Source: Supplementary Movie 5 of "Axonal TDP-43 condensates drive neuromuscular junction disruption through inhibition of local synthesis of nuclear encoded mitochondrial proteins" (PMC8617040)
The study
The authors grow mouse motor neurons and skeletal muscle cells in microfluidic chambers, where axons reach muscle in a separate distal compartment. They study TDP-43 in axons, local protein synthesis and neuromuscular junctions (NMJs) in the context of ALS.

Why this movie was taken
It is the treated half of a pair; Movie 4 is the untreated control. Wild-type primary motor neurons were co-cultured with primary mouse muscle cells transfected to resist puromycin. Puromycin (100 µg/mL), a protein synthesis inhibitor, was added only to the distal/NMJ compartment for 16 h before imaging. Axons and muscles are loaded with the calcium indicator Oregon Green BAPTA (OGB; brighter when calcium rises), shown in an intensity colour scale, apparently dark purple (low) to yellow (high). Arrowheads mark a presynaptic axon and a muscle. Single panel, spinning-disk confocal, 40x. Culture age is given as 10 days in the movie legend, 12 in the methods. The printed clock runs from 0 to 13 s over 56 frames (recording stated as 25 frames per second). Scale bar 20 µm.

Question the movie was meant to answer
Do calcium signals change over time in the axon and in the muscle, and if so, where and when?

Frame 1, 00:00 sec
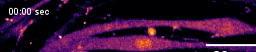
Two long myotubes lie side by side and converge at one end, and thin beaded processes around them are probably motor axons, although no arrowhead yet identifies the presynaptic one. At a working neuromuscular junction, an action potential opens calcium channels in the axon terminal, and the calcium entry releases acetylcholine. Acetylcholine receptors then depolarise the muscle membrane, and the sarcoplasmic reticulum releases calcium throughout the fibre, making it contract. OGB can report both steps: a brief rise in the axon, then a larger one in the muscle.

By its label, this culture's distal axons have spent 16 h with puromycin, which cuts growing proteins short, while the transfected muscle should keep translating. The experiment therefore asks whether synapses still signal when the distal axon cannot renew proteins locally; nothing in the image itself reports the treatment.

Both myotubes show moderate, fairly even OGB signal along their length, as expected of resting fibres, with no wave front or striking difference between them. The brighter patch in the lower myotube and the swelling of the upper one may be thicker, nucleus-containing regions, because OGB brightness also follows dye amount and cell thickness. The compact bright body between them could be a rounded cell or an axonal swelling. One frame cannot distinguish steady rest from a moment between transients.

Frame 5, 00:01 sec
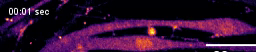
Both myotubes stay at rest through this first second: their OGB signal only flickers at the level of noise, with no wave and no fibre-wide rise. Neither fibre visibly shortens, so there is no sign of the sarcoplasmic reticulum releasing calcium to drive a contraction. In cultured myotubes, a global calcium transient usually lasts hundreds of milliseconds or more, so one should have shown at this sampling of about four images per second. A brief single-spike rise in an axon could fall between images.

The one event is at the converging end. A faint, broad process there brightens within the first quarter second, together with the dim margin that it joins beside the myotubes, and both fade by the end of the second. They are probably parts of one thin cell overlapping the fibres' end. The bright spot at its base slides by a few tenths of a micrometre at the same moment, so a calcium rise with a small twitch is possible, although one event cannot exclude a local focus shift.

The beaded processes and the rounded body hold steady, probably because of concentrated dye or sustained calcium rather than firing. One quiet second of muscle cannot yet be blamed on puromycin, because spontaneously active synapses also pause between events.

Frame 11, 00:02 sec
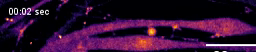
The broad process at the converging end brightens again, within one image at the end of this second, after lying dim for most of it. The dim margin that it joins beside the myotubes brightens with it, so one continuous thin cell overlapping the fibres' end is the likely source. The process is broader than the beaded axons nearby, which argues against a single motor axon. The rise spans the whole visible length at once, as a fast calcium transient would, and the bright spot at its base again slides slightly. This is its second brightening in this form, so a chance focus change is less likely than a cell that raises calcium and twitches, probably a faint muscle cell, though its identity is a guess.

Neither myotube answers with a fibre-wide rise or a contraction, and the beaded axons stay at their earlier levels. The fibres and their axons are therefore still at rest, and this interval says nothing about transmission between them.

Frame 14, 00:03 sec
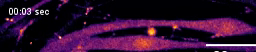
The broad process at the converging end loses its brightening over roughly half to three quarters of a second, and the margin that it joins fades with it. A fast rise and slower fall is what a cell shows when calcium is released and then pumped away. The bright spot at the base returns toward its earlier position over the same time, so the fading accompanies the relaxation of a small local movement. The rounded body and the rest of both fibres do not move with it, so the whole culture is not shifting or changing focus.

The beaded axons stay steady, with no sign of firing together. Neither myotube follows with a fibre-wide rise or a shortening. This process is broader than the axons, so the fibres' silence is no evidence of failed transmission; probably a neighbouring cell was active while both marked partners rested.

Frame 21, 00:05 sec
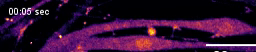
The broad process at the converging end brightens a third time, all along its visible length and within one image, after about a second and a half near its dim level. The adjoining margin brightens with it and the bright spot at its base slides slightly again. The events come about two and a quarter to two and a half seconds apart, so this cell is probably cycling rhythmically. Its overall signal rises rather than merely shifting place, which favours a calcium transient with a small twitch over movement alone. An out-of-view cell tugging this spot in and out of focus remains possible.

Both myotubes remain at resting OGB levels, with no wave, fibre-wide rise or clear shortening. The fine strands between them, and the beaded axons, keep their signal, so nothing suggests that the axons contacting the fibres have fired.

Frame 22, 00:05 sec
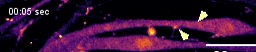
The authors' arrowheads now identify the pair to follow: the upper myotube, and a fine axon that touches its inner edge at a small bright swelling, bridging the gap toward the lower myotube. The process I had been following at the far myotube edge is therefore not the marked presynaptic axon, so its repeated brightening, which is still near its peak here, says little about this contact.

The marked axon is at rest: its swelling and its strand across the gap keep the signal they had one image earlier. The lower arrowhead now covers a short stub of the axon beyond the contact, so the axon looks shorter without having changed.

The marked myotube stays at resting OGB level on both sides of the contact, with no local rise, wave or shortening. With neither partner active, this image does not test transmission.

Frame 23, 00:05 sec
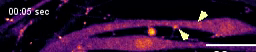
The marked axon and myotube both stay at rest across this interval. The swelling where the axon touches the myotube and the fine strand bridging the gap hold their OGB signal, so there is no sign of calcium entering this terminal. The myotube shows no local rise at the contact, no spreading wave and no shortening, so its sarcoplasmic reticulum is probably keeping its calcium stored. With no presynaptic rise to answer, the quiet muscle says nothing yet about whether transmission works after puromycin; a single spike falling between images could still have been missed.

Only the unmarked process at the converging end dims, with the margin that it joins, and the bright spot at its base slides back. This ends its third event, and the repeated pairing of signal and movement fits a cell that raises calcium and twitches, although movement alone is not excluded. Its cycle continues without any response from the marked pair.

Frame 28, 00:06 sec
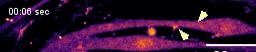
The marked axon and myotube stay at rest for another second. The axon's swelling at the contact and its strand across the gap show no rise beyond flicker, so there is no sign of calcium entering the terminal. The myotube shows no wave or shortening. Its wide region mottles from image to image without any spread along the fibre, which is noise rather than release from the sarcoplasmic reticulum. A small bead at the lower edge of that region brightens slightly for an image or two and then settles, too little to call an axonal calcium transient.

The unmarked process at the converging end stays dim, between its rhythmic events. Because the marked axon gives no detectable signal, the muscle's silence cannot be read as failed transmission, and seven seconds is too short to establish how often this pair fires.

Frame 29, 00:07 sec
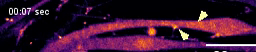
The marked myotube now fires its first clear calcium transient: OGB rises along its whole visible length within one image, from the tapering end past the contact and into the wide region, reaching most of its final height at once. A muscle action potential triggering calcium release from the sarcoplasmic reticulum would do this. The rise has no visible front, so its starting point cannot be placed, and the fibre does not clearly shorten. The lower myotube and the rounded body stay near their earlier levels, so a focus or illumination change is unlikely, and the two fibres are not firing together.

One part of the marked fibre lags: the middle of the wide region, brighter at rest, has barely risen while the cytoplasm around it is already high. That is probably a nucleus, which calcium enters late by diffusing through nuclear pores, as measured in heart muscle cells (PMC6373492).

The marked axon's swelling is brighter too, although it lies against the brightened fibre, so muscle signal contributes. Its strand is unchanged. A few thin axons well away from the fibre have brightened just above their flicker, a first hint that axons are becoming active in the same quarter second. If so, neural drive is possible, but one image cannot give the order.

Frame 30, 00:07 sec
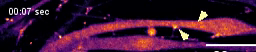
The marked myotube holds its calcium high and climbs slightly: OGB stays raised along the whole visible fibre, with no dimming. The middle of its wide region, which lagged one image ago, has now nearly caught up, as a nucleus would while calcium diffuses in. Release from the sarcoplasmic reticulum is still balancing or outpacing its pumps, either because uptake is slow in these immature fibres or because the fibre is being driven repeatedly; dye kinetics could also prolong the signal. The lower myotube stays at rest, and the active fibre still does not clearly shorten.

The thin axons keep rising. A fine axon approaching the fibre from the outer side, and beaded axons further off, are now clearly above their resting flicker, and the bead cluster at the lower edge of the wide region and the marked swelling brighten again. These axons' rise is more gradual than the muscle's, as expected if a burst of spikes adds calcium step by step. The marked strand itself has not yet risen.

The unmarked process at the converging end also brightens, with its margin and spot changing as before, on schedule with its own rhythm.

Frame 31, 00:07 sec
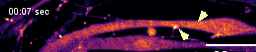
The marked myotube reaches the height of its transient: OGB is at its strongest along most of the fibre, and the nuclear region in its wide end has filled to the same relative level as the cytoplasm around it. There is no recovery and no travelling front. The lower myotube remains at rest, so the high calcium is still confined to one fibre, and the active fibre shows no measurable shortening.

The marked axon's strand across the gap now rises above its flicker for the first time, and its swelling brightens further. Other thin axons rise in the same images, while the rounded body, the lower myotube and a few isolated beads do not. General sharpening is therefore unlikely, and calcium entering several axons together is the better reading, probably because they belong to one neuron or fire in the same burst. The marked strand follows the muscle's onset by about half a second, but other axons began at about the same time as the muscle, so the lag may reflect a weak signal in a very thin process rather than late firing.

The unmarked process at the converging end peaks again, keeping its own rhythm.

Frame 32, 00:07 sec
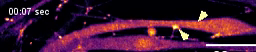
The marked axon now shows a clear calcium rise. Its strand across the gap roughly doubles in OGB signal, most of it within this one image, and its swelling at the contact reaches its brightest level so far. Fine beaded axons on the outer side of the fibre and the bead cluster at the wide region's edge step up together with it. The rounded body, the isolated bead near the tapering end and the lower myotube do not change, so this is calcium entering a set of axons rather than a change of focus. Continued firing would explain the step-up, each spike adding calcium faster than the axon can clear it.

The marked myotube still carries raised calcium along its whole visible length. Its tapering end and narrow part look slightly dimmer than one image earlier, a hint that pumps are beginning to overtake release. Axon and muscle are thus active together, which fits transmission at this contact without proving it. No other fibre responds, and neither fibre visibly shortens.

The unmarked process at the converging end fades again.

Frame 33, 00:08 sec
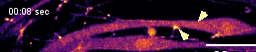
The marked myotube is now clearing its calcium: OGB falls along the whole visible fibre, losing about half or more of its rise in one image, from the tapering end past the contact and into the wide region. The sarcoplasmic reticulum's pumps have overtaken release, ending a raised phase of about a second. The fall shows no travelling edge. The middle of the wide region keeps more signal, as it also lagged on the rise; a nucleus that loses calcium slowly through its pores explains both, whereas thickness alone would not delay either. The recovering fibre keeps its outline.

The axons do not fall with it. The marked swelling and strand stay at their raised level, and fine axons on the outer side of the fibre reach their brightest, one of them now traceable along the fibre's outer edge as the muscle dims beneath it. The bead cluster by the wide region stays well above rest. Axonal calcium therefore outlasts muscle calcium, as expected if a burst has loaded the axons and they clear it more slowly. The muscle's recovery just as the axons stop climbing would fit the end of that burst, though spikes themselves are not resolved.

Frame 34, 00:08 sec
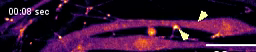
The marked myotube has lost most of its calcium rise: OGB is close to rest on both sides of the contact and through most of the wide region, while the middle of that region still holds about half of its rise. This is the expected nuclear lag, in both directions, around one transient. The decline takes several images, whereas the rise appeared within about one, fitting fast release from the sarcoplasmic reticulum and slower pumping back. The fibre dims along its length with no receding front and keeps its outline. The lower myotube and the rounded body hold their signal, so bleaching or focus loss does not explain the fall.

The marked axon's swelling and strand stay high, as do the outer axons and the bead cluster by the wide region. The axons are in a calcium plateau while the muscle recovers. OGB binds calcium tightly, so the dye may exaggerate the length of this plateau, and residual calcium after a burst is likelier than continued firing, because the muscle is no longer being driven.

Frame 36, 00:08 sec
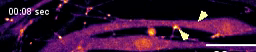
The marked myotube's cytoplasm has returned to about its resting level, and only the nuclear region in its wide end still gives up the last part of its rise. The brightness that will be left there is mostly the region's own resting level, since it was already brighter before the transient. The narrow part keeps a trace of extra signal where a raised axon runs along the fibre's outer edge, so this need not be muscle calcium. The lower myotube and the rounded body keep their signal, and no second muscle transient has started.

The axons remain high. The marked strand holds about twice its resting signal, the swelling has slipped only slightly, and the outer axons show no decline. Axonal calcium therefore persists for a second or so after its peak while the muscle is quiet. Motor terminals take up much of a large calcium load into mitochondria during repetitive firing (PMC4085874), and slow return from such stores could help to hold it up, but this movie does not report mitochondria.

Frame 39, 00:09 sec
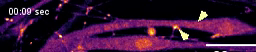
The marked myotube has finished recovering: OGB along the narrow part and in the wide region now only mottles around its resting level, so the sarcoplasmic reticulum has probably taken back most of the released calcium. No second transient follows, and the fibre's outline is unchanged. The marked axon still carries raised calcium, its strand and swelling clearly above their level before the transient, and the outer axons remain on their plateau. Muscle and axon cleared the same episode at very different speeds.

At the fibres' converging end, the unmarked process brightens again along its visible length in the last image, with the margin that it joins. The bright spot at its base slides and a small bead appears beside it. This is the same paired event as before, about two seconds after the last one. The process looks broad and diffuse, so it is probably a thin overlapping cell with its own rhythm of calcium and twitching rather than an axon. Neither myotube responds.

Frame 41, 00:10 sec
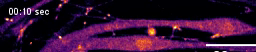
The marked myotube stays at rest after its single transient: OGB along the narrow part and in the wide region only mottles from image to image, with no rise, wave or shortening. The small brighter speck in the fibre beyond the contact appears in one image without spreading, so it is noise rather than local calcium release. The lower myotube also stays quiet. Cultured fibres often need time before firing again, so this pause is not yet evidence of a puromycin effect.

With the arrowheads gone, the marked axon's swelling is seen to continue as a short stub beyond the contact, present before the marker covered it and now clearly brighter than it was then. Its strand across the gap is also still well above rest. This confirms, without the overlay, that calcium in the marked axon remains raised about two seconds after its peak, long after the muscle has recovered. The outer axons have just begun to decline together.

The unmarked process at the converging end fades again and the bead at its base is lost, closing another of its events.

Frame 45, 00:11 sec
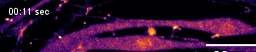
The marked myotube stays at rest for roughly another second: OGB in its narrow part and wide region only mottles, with no rise, wave or shortening, and the lower myotube is equally quiet. Resting calcium is holding steady after the transient, so the sarcoplasmic reticulum is probably keeping its calcium stored, and there is no sign of rhythmic firing at this pace.

The axons are now visibly clearing. The marked axon's strand and stub lose some of their signal and the outer axons fall in parallel, to about two thirds of their rise. A smooth, shared decline is what calcium extrusion and store uptake would give after firing has stopped; a new spike or burst would interrupt it, and none does. With no new presynaptic event, this interval does not test transmission again. The muscle's silence is what a junction should show while its axon is only recovering.

The unmarked process at the converging end stays faint, between its events.

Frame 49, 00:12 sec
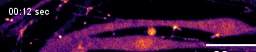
The marked myotube stays at rest. OGB in its narrow part and wide region only mottles, and it has now been quiet for about three seconds since recovering from its single transient. The marked axon's strand and the outer axons continue their slow shared decline and have lost about half of their rise, still without a new step upward. No further presynaptic event has occurred, so the quiet muscle again leaves transmission untested beyond the one shared episode.

The one new event is at the converging end, where the unmarked process brightens within one image together with the margin that it joins, while the bright spot at its base rounds up and slides. The same combination has returned every two to two and a half seconds, which fits a thin cell with a regular calcium and twitch rhythm. That cell may be an immature muscle cell, a guess. The marked muscle fired only once across these repeats, so whatever drives them does not reliably excite it.

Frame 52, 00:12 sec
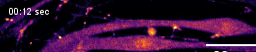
The process at the converging end fades back toward background over roughly half to three quarters of a second, along with the margin that it joins. It had brightened within a single image, so the rise is fast and the fall gradual. A calcium transient has that shape, and a thin cell overlapping the fibres' end would make process, patch and margin appear and fade together. The bright spot also slides back as it fades, which fits a twitch and its relaxation in the same cell; movement from outside cannot be fully excluded.

The marked myotube stays at rest, with no wave or shortening. The marked axon's swelling, stub and strand remain above their starting level and keep drifting down, as do the outer axons, so the axon is still clearing its earlier load. Whatever drives the fading process again fails to excite the marked fibre, and the axon shows no new event for the muscle to answer.

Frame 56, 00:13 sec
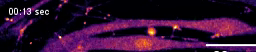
The marked myotube ends the recording at rest, and the marked axon ends it still recovering: its strand and swelling keep roughly 40 per cent of their rise or more, and the outer axons have fallen to a similar level. The lower myotube is steady, and the process at the converging end is dim between its rhythmic events.

Over the 13 s, the marked myotube released calcium once, at about 7 s, along its whole visible length, and recovered by about 9 s, with a nuclear region that lagged on both the rise and the fall. The marked axon and several other axons rose in the same episode. Some began within about a quarter second of the muscle, the marked strand jumped about three quarters of a second after it, and all then fell slowly, halving in about four seconds. Axon and muscle therefore became active together, as expected of a working junction. In similar compartment cultures, such synchronised transients were abolished by tetrodotoxin on the neurons (PMC4359927). The sampling cannot show which partner fired first here, so neural drive is likely but not proven. Nothing in this recording shows a failed junction, and it gives no evidence that puromycin silenced this pair.

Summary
At a working neuromuscular junction, calcium entering the axon terminal releases acetylcholine; the depolarised muscle then releases calcium from its sarcoplasmic reticulum. This recording shows one episode with both halves. The marked myotube rested until about 7 s, then rose along its whole visible length within one image, stayed high for about a second, and was near rest by 9 s, consistent with rapid release and slower pumping back. A nuclear region in its wide end lagged on the rise and again on the fall, as expected of calcium diffusing through nuclear pores. Thin axons, including some well away from the fibre, began to rise within about a quarter second of the muscle. The marked axon's strand roughly doubled between 7 and 8 s, its swelling brightened, and all these axons then declined together, halving in about four seconds. The rounded body and lower myotube did not change, so focus is a poor explanation. No clear shortening was seen. A broad unmarked process at the converging end brightened about every 2.3 s, independently of the pair.

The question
Yes, in both. The muscle produces one fibre-wide transient, from about 7 s to 9 s. The marked axon and its neighbours rise over about a second from about 7 s, peak near 8 s, and are still partly raised at 13 s. The two partners are active together, which fits intact transmission, and in similar cultures synchronised axon and muscle transients need neuronal spikes (PMC4359927). Four images per second cannot show which fired first. The result conflicts with the label: the legend of this treated movie describes an axonal transient with an unresponsive muscle, which is what the file labelled as the untreated control shows, while this file matches the control's description. The two files may have been exchanged, so no puromycin effect should be read from this recording until that is settled.

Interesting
First, several axons rose together while only one of two neighbouring myotubes answered. The axons may be branches of one neuron that innervates only the marked fibre, or fire in one network burst. The shared rise is clear; the wiring is a guess. Labelling single neurons, then blocking acetylcholine receptors or applying tetrodotoxin to the neuron compartment, would test it.

Second, the axons rose gradually while the muscle jumped at once and stayed high until the axons stopped climbing. A short burst, adding axonal calcium spike by spike and holding the muscle active, would explain this. The order of events is measured, but the burst is inferred. Faster imaging with a low-affinity dye, or electrical recording from the axon, would resolve the spikes, and a mitochondrial calcium sensor would test what slows the clearance.

Third, the process at the converging end repeated a fast rise, slower fall and slide of its bright spot by a few tenths of a micrometre. A thin, rhythmically twitching muscle cell is the likeliest source. The rhythm is clear, its identity is not. A muscle marker, a calcium-insensitive dye and blocking contraction with blebbistatin would separate calcium from movement.

